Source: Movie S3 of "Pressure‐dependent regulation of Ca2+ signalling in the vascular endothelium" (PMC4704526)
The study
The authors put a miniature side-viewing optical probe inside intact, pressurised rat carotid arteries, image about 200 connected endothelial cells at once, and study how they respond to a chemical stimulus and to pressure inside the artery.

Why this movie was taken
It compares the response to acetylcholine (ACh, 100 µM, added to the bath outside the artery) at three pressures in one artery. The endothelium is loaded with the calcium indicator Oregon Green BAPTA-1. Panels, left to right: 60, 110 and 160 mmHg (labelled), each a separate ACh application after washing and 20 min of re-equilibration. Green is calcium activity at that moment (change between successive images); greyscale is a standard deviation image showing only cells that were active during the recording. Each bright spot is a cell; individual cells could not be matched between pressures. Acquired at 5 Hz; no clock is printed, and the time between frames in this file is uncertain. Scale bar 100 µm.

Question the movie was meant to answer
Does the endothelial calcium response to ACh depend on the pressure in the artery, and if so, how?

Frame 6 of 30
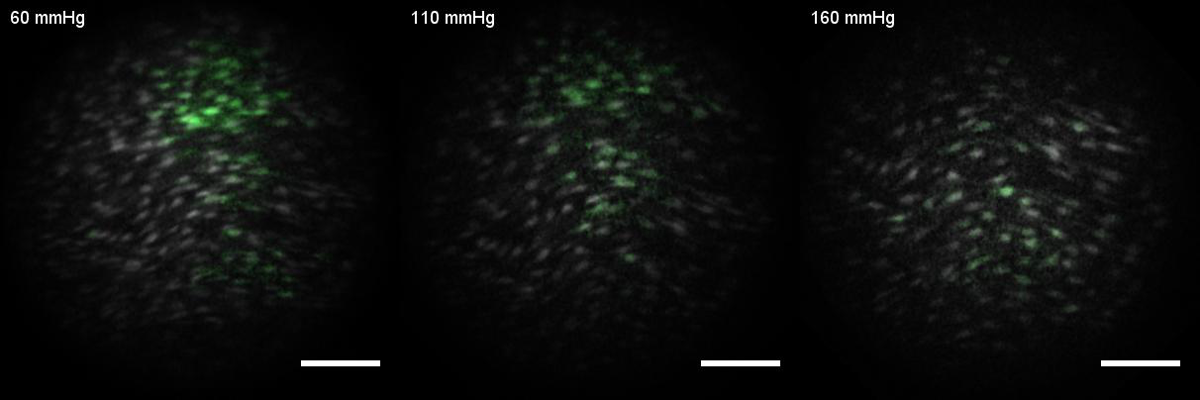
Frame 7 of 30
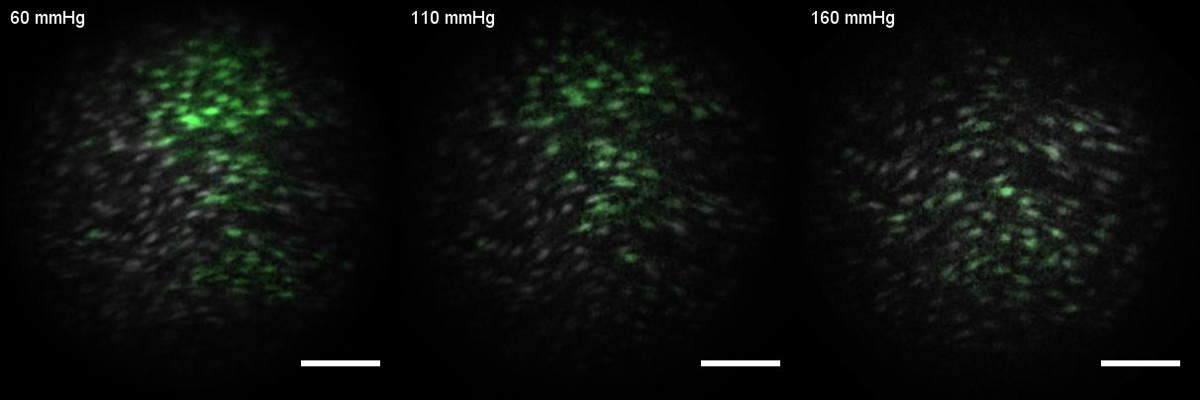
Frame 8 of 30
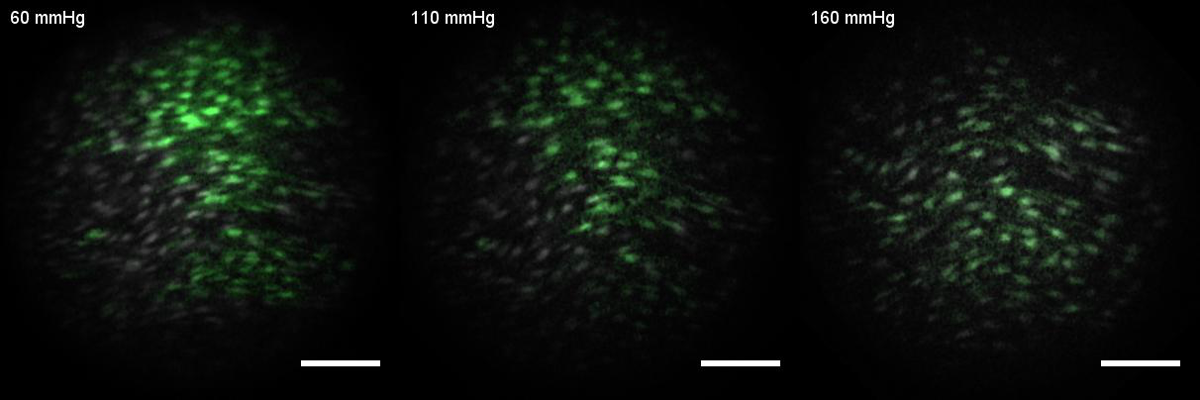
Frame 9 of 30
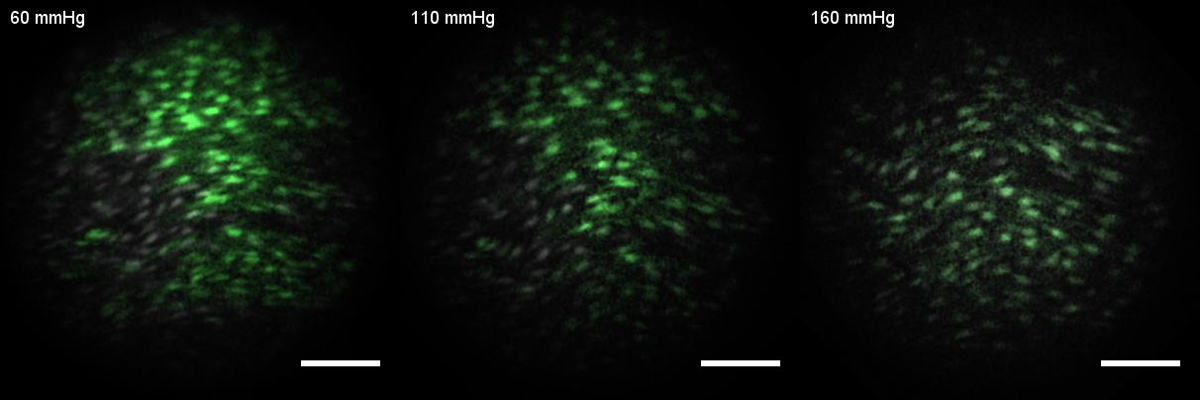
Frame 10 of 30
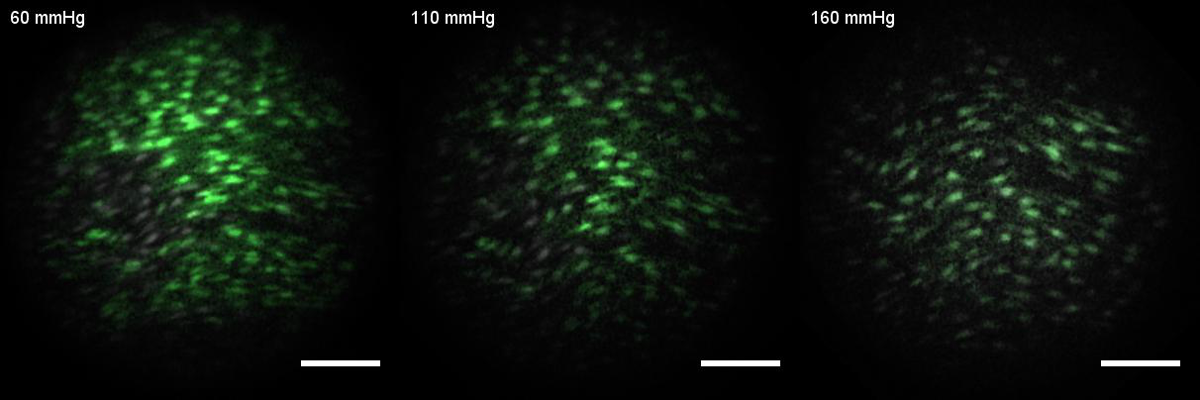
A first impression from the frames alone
A file of neighbouring cells starts and stops in sequence, resembling a local relay. Frames: the cell at the end nearest the first cluster is active by frame 6 and bright at frame 7. The next cells brighten around frames 7-8, and the far end brightens only over frames 8-10. They stop in the same order: the near end is greyish by frame 14, while the far end stays bright to about frame 15. By eye the start moves several tens of micrometres in two to three frames. The notes argue against one sheet-wide wave, but this file could be a short cell-to-cell wave through gap junctions inside a patch. Inference: a gradient of ACh arrival along the file would give the same order.

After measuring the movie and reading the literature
Neighbouring artery-lining cells activate in order
A short row of four or five neighbouring artery-lining cells does switch on one after another, but it lies inside the wider spread of activation that the paper already reports, and the movie cannot show whether one cell triggers the next.

Nothing in these files can separate a relay from cells firing independently: that needs controlled IP3 release or a clean blocker, and neither is available here. What can be checked is the timing.

At 60 mmHg a row of four clear cells (perhaps five) among 242 does switch on in sequence, at frames 5.7, 7.0, 8.3 and 9.0-10.0 over about 95 um. Moving the measuring box or subtracting local background keeps the order. Two parts of the first reader's account are weaker. The row does not run to the outer edge, because the next cells outward start earlier (7.8 and 8.9). And the matching stop order adds little, since pulse length is nearly constant and onset and offset correlate at 0.947.

Is the row special? Only slightly. Neighbours share onset times across the panel, a smooth surface explains 59% of the timing, and almost one in five random four-cell chains is ordered. Against this, all four row cells fire ahead of a map built without them, and that map misorders the last two. Some order finer than the smooth map is therefore present, as a short relay or a small group of sensitive cells would both produce.

The row's apparent speed, with frames about 0.2 s apart, is 140-165 um/s, faster than published waves of 43 um/s and 70-73 um/s. A cell about 22 um off the row starts about a second later. Both count against a simple relay without excluding it. A single ACh front also fails: a plane explains 26% of the timing, and the late island is approached from several sides. The coarse map recurs at 110 mmHg (0.81, none of 43 controls) but not at 160. Recurrence fits stable sensitivity, a repeatable route, or uneven but fixed delivery through the wall.

The source paper already reports clusters, waves and a repeatable path, and shows this recording in Fig. 7A. It does not isolate this row. Figs 2, 4, 5, 6 and 10 were also viewed; none tests gap junctions. Later work by the same group found two common blockers nonspecific and IP3-evoked waves unchanged by Gap27, in mesenteric artery. Gap-junction diffusion is thus the least favoured form of the idea.

Verdict: a true but ordinary detail of a reported progression; cause untested; low interest.

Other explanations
1) Cell-to-cell spread contributes to the file: about 35% (overlaps with the best explanation, since spread may build the map). By gap-junction diffusion specifically: about 7%. For: order of 4 cells, fine residual order, the file running ahead of its surroundings, and published cell-to-cell IP3 waves of 70-73 um/s. Against: apparent speed along the file about 140-165 um/s (97 um in 3.25 frames; inference), about twice that and 3-4 times the 43 um/s of ACh waves in rat carotid; cell (138,158), about 22 um from file cell (148,144), starts 5.3 frames (about 1.1 s) later; cells beyond the far end start earlier; Gap27 left IP3-evoked waves unchanged, though in mesenteric artery. Speed is not decisive: apparent speed exceeds true speed where fronts merge or cut the line obliquely.

2) One planar ACh arrival front: about 15% as main cause. For: ACh must cross the wall from outside; local slopes imply a median 99 um/s in 64 of 115 patches with R2>0.4 (selected patches). Against: a plane explains 26% of onset variance; slopes point in all directions and the late island is reached from several sides; 10% of 327 pairs within 25 um differ by 3 frames or more. Patchy but repeatable delivery through the wall would also explain the 60-110 match and is not excluded.

3) Artefact of smoothing, bleed or display threshold: under 5% for the start order, which survives background subtraction and ROI shifts. The stop order mostly follows from pulse length.

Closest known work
Nearest: PMC4704526 (source; passages and figures opened): same recording, same cluster-to-field progression, called waves. Left over: only the cell-by-cell timing of this one file.

PMC4836367 (Wilson 2016; passages opened): same preparation; colour-coded activation-time map (its Fig. 2D), 43 um/s ACh waves, like-sensitivity cells cluster; it asks directly whether neighbours fire by a wave or separately and finds the gap-junction blockers nonspecific. Differs: ACh concentration, not pressure.

PMC12243451 (2025; passages opened): local IP3 uncaging gives 70-73 um/s cell-to-cell waves, unaffected by Gap27; proposes IP3-driven receptor activation on the neighbour. Differs: mesenteric artery, controlled start point. Close to the test the first reader asked for.

PMC9328419 (2021; passages opened): carbenoxolone and 18b-glycyrrhetinic acid block waves by inhibiting IP3-evoked Ca2+ release, so block by them would not prove a gap-junction relay.

PMC3531288 (search abstract only): mechanically evoked waves along cultured endothelial chains.

What is left as new: nothing beyond the detail of one file.

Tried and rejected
Scale-bar search first looked too low in the frame and failed, redone in a check. A planar delivery front was rejected as main cause (R2 0.26). Optical bleed was rejected by ring subtraction. Stop order was rejected as independent evidence (r=0.947 with onset). The first control for the 60-110 match used only three flips, and flips of the 160 map reached 0.48 and 0.61 against 60 and 110, so that control was too weak; it was replaced by 43 rotated or flipped maps. A leave-the-file-out map was run and partly counted against my reading. S3 drift could not be tested because the grey layer is fixed. The file was picked by eye after the fact, so no p value is attached to it.

